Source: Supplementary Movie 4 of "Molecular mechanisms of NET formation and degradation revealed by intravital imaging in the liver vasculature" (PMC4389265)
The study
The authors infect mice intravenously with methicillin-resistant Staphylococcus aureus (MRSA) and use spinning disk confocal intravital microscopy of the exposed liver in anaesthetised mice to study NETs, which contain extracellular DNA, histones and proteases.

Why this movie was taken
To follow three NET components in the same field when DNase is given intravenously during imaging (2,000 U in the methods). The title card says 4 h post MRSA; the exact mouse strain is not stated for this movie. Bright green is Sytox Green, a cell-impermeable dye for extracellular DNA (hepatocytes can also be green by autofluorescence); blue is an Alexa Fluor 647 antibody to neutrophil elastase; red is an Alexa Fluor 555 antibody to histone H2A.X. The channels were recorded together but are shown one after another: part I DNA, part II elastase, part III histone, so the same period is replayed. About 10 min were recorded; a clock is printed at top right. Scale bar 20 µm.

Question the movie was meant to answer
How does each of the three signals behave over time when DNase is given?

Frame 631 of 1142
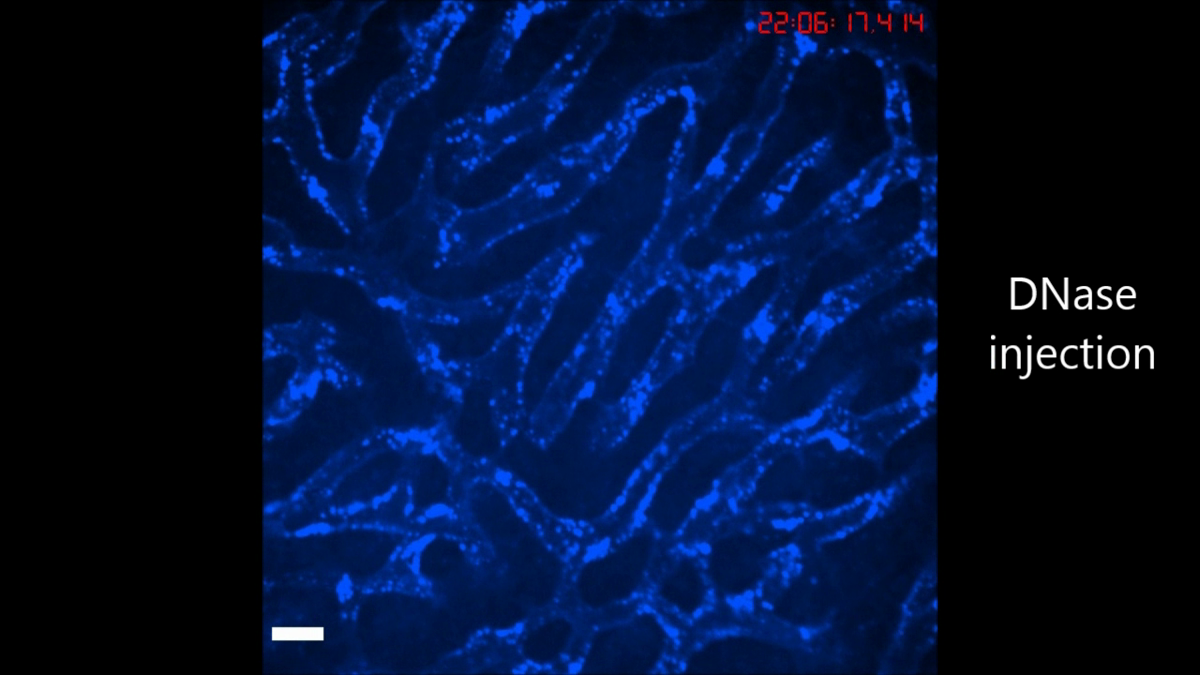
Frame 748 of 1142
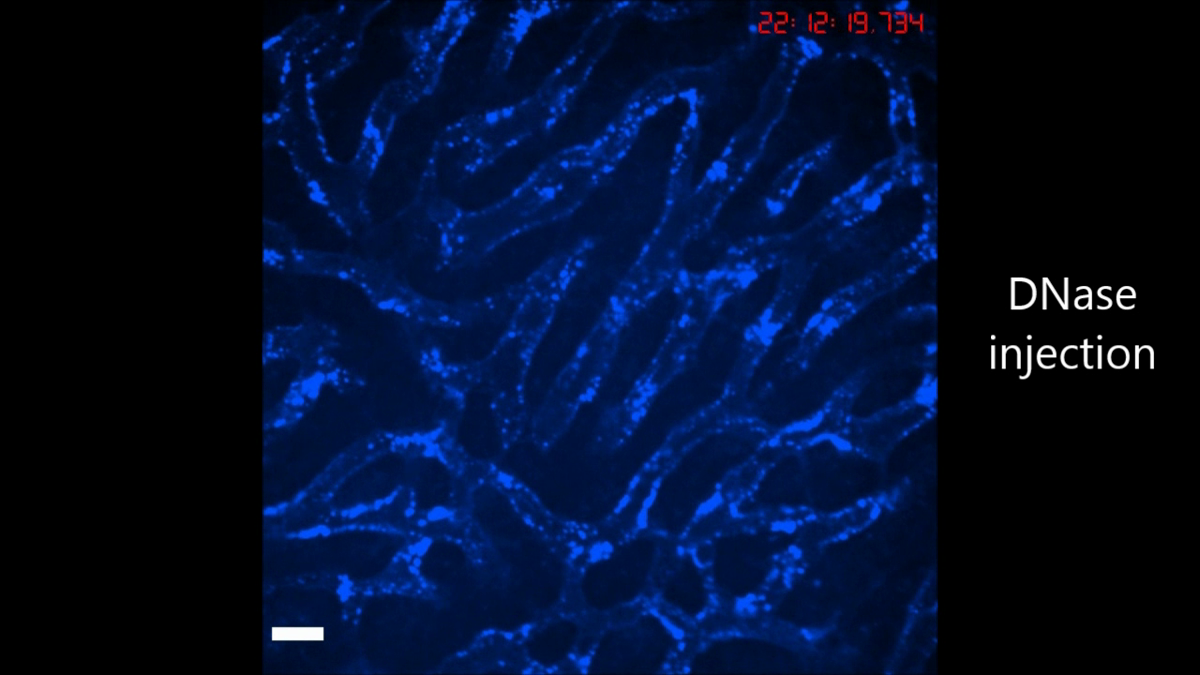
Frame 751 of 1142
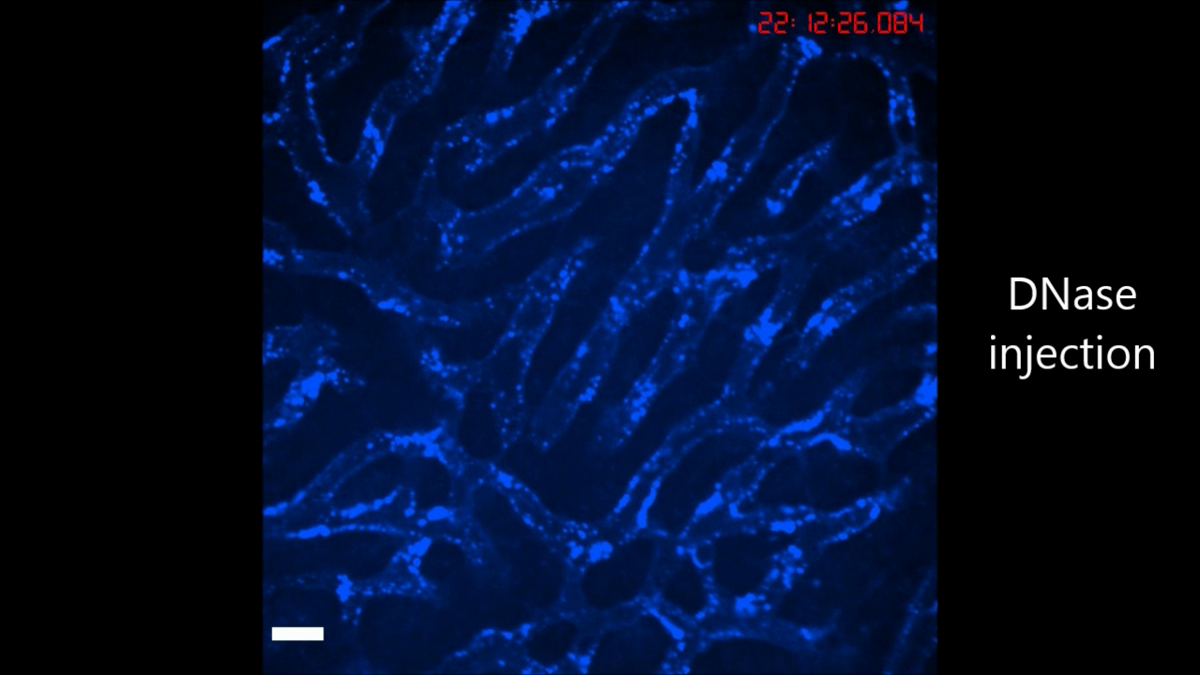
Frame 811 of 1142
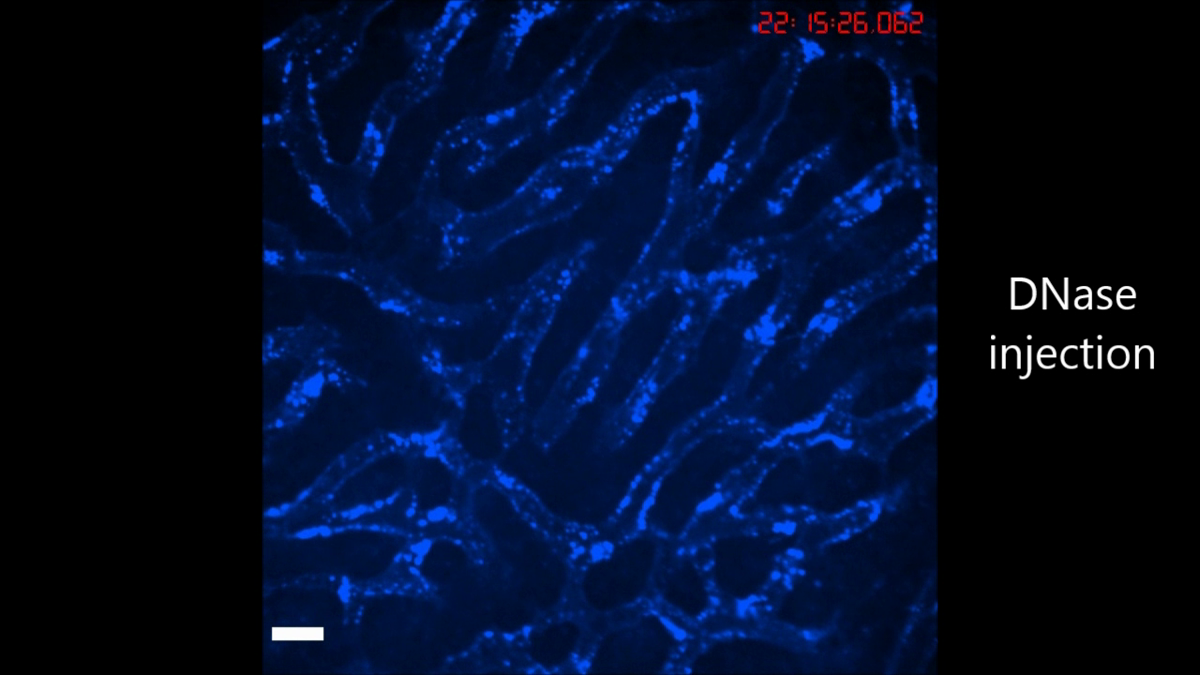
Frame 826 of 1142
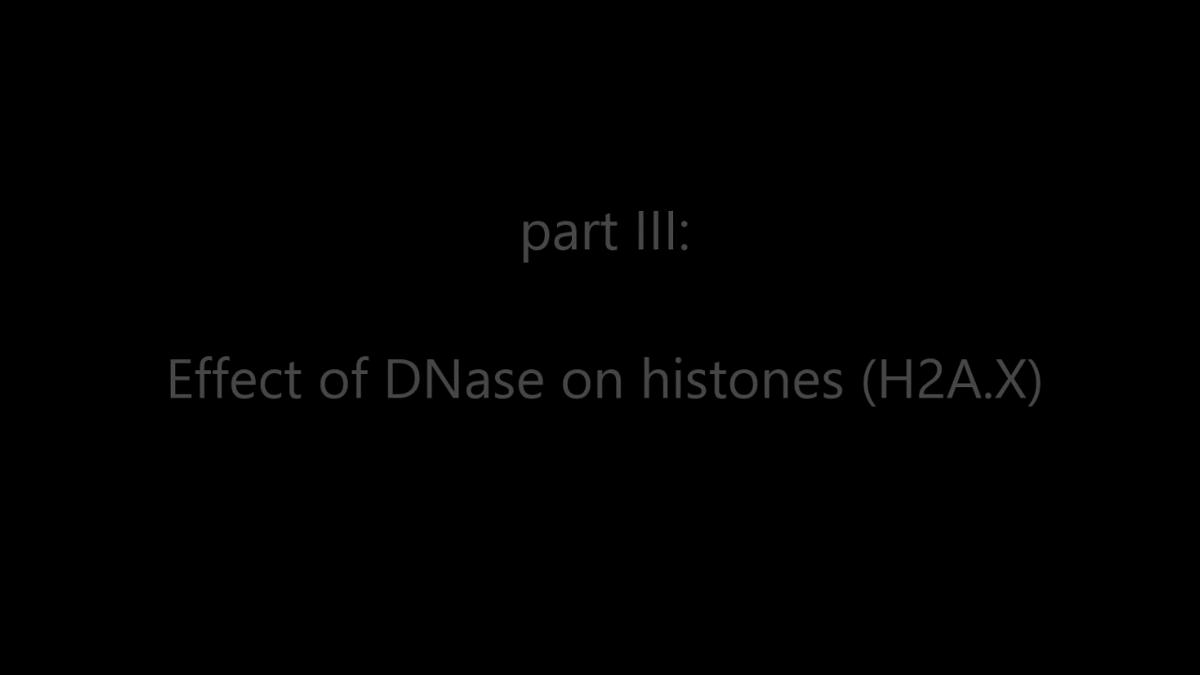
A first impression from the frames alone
Elastase and histone form matching necklaces of discrete beads along both walls. Seen: both labels form rows of similar small dots, often along both sides of a lumen, and the two patterns match closely even far from any bright DNA deposit. Known: liver endothelial and Kupffer cells take up antibodies and chromatin complexes avidly. Inference: NET shreds stuck to the wall would more likely be irregular and patchy, so the dots could be endocytic vesicles holding NET fragments or both antibodies. Uptake would also explain why DNase does not remove them. Dye leakage between channels could exaggerate the match.

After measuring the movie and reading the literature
Elastase and histone beads creep along liver vessels
In one infected mouse liver, small dots carrying both elastase and histone line the vessel walls, and a minority creep by more than a micrometre in two minutes, but whether they lie inside or outside the wall cells is untested.

The first reader saw matching rows of elastase and histone beads on the sinusoid walls and suggested that wall cells had swallowed NET fragments or antibodies.

The deciding tests cannot be run here: no cell, membrane or pH marker, no surface quench, no isotype control. The tests that could be run do not place the beads inside cells.

The beads and their match are real. Three quarters of 628 histone spots have an elastase partner within 1.2 µm, ten times chance. This holds away from bright DNA: 280 of 346 spots more than 20 µm from a deposit are paired. Spacing is irregular, clumps and continuous lines coexist, and a third of histone spots carry a weak DNA spot. Elastase fades while histone rises slightly, so dye leakage is not the main cause.

Some beads move. In the first two minutes, 39 of 249 paired beads shifted more than 1 µm relative to their neighbours, and in 32 of the 39 the separately displayed elastase image shifted likewise; two later windows agree. Neighbouring beads are uncorrelated, tissue texture is steady, and a simulated immobile movie gives almost no growth of displacement. Movement is mainly along the wall. Most beads moved less than 1 µm. Elastase beads in both mice of Supplementary Movie 5 show growing displacement too; histone was not shown there.

What this means is open. Slow independent creep fits endocytic vesicles, and liver endothelium and Kupffer cells are known to take up immune complexes. Against this, beads with DNA creep as much as beads without, and 100 of 127 DNA-positive beads lost over half their DNA contrast, nearly all after the DNase mark, while histone stayed. That suggests DNase reached them, though bleaching is mixed in. Sliding surface fragments are almost as likely. Neutrophil vesicles bound to NETs, described in mouse liver, are another candidate.

Antibody uptake regardless of target is unlikely to dominate, since mice lacking elastase or PAD4 lose most of both signals. That does not exclude uptake of NET fragments. Faint beads in untreated mice and a third goat antibody with a similar pattern leave some background.

The paper reports overlap and persistence, shows beads in Fig 3a without describing them, and argues for extracellular attachment. I found no mention of bead motion or uptake. Searches covered open-access titles and abstracts only. I give about 45% to vesicles and 40% to surface fragments.

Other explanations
1. Extracellular NET pieces on the wall, partly VWF-held and able to slide, about 40%. For: DNA loss from beads after DNase and equal motion of DNA-positive beads; VWF block and ADAMTS13 lower stained area. Against: a wholly fixed deposit would not creep. Motion relative to blood flow not tested; near-zero neighbour correlation speaks against common drag.
2. Neutrophil-derived vesicles coated with or bound to NET proteins, about 7%. For: such vesicles co-localise with elastase in mouse liver sinusoids (PMC10897202). Against: no vesicle marker here.
3. Uptake of antibody regardless of target as main cause, about 5%. For: a third goat antibody (MMP-9) gives beads, faint beads in untreated mice; no isotype control for NET imaging found in the text read. Against: NE-/- and PAD4-/- areas fall strongly for both labels, with one threshold for all groups within an experiment.
4. Spectral leakage as main cause, about 3%: opposite time courses, variable ratios.
5. Focus or tissue drift as the source of motion: unlikely for the co-moving beads (immobile control, tiles, neighbour null), but it may cause lost tracks.

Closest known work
PMC4389265 (opened): same movie; overlap and persistence are theirs, bead motion is not in what I read. PMC10897202 (opened at passages): intravital mouse liver in endotoxaemia, DNA, NE and H2A.X in sinusoids, neutrophil vesicles co-localising with elastase, administered vesicles mostly phagocytosed by Kupffer cells within 5 min; nearest other case, but no moving dual-labelled NET beads in the passages read. PMC8542980 (opened at passages): LSECs clear immune complexes by FcγRIIb2 and oligonucleotides; no NETs in the passages read. PMC2410242 (opened at passages): endothelial and Kupffer endocytosis of immune complexes. PMC10002918 (opened at passages): NET degradation review. PMC7977263 (not opened): synovial macrophages engulf NETs. Left as new: a measured count of elastase/histone beads that move together along the sinusoid wall during DNase.

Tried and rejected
Misalignment, chance overlap, simple leakage and tissue deformation do not explain pairing and co-motion. Immobile synthetic control stays flat; it is simulated with approximate noise, not a real fixed particle. DNA status as an inside/outside test failed. Earlier I gave 60% to vesicles and said DNA fading began before DNase; the pre-injection fall is small (21.7 to 20.0 in 54 s) and most loss follows the marked time, so both statements are changed. Bead loss in the global frame (44% histone, 39% elastase within 3 px after 10 min) mixes motion, focus and deformation and is not used as a motion count. 7 of 39 movers (0-120 s) disagreed between channels; most paired beads (210 of 249) moved 1 µm or less. Bright deposits and tissue background also lost green (147 to 78; 43 to 35), so DNase, bleaching and free-dye loss are mixed. First script failed. Not done: no-DNase movie with all labels (none supplied), flow-direction test.

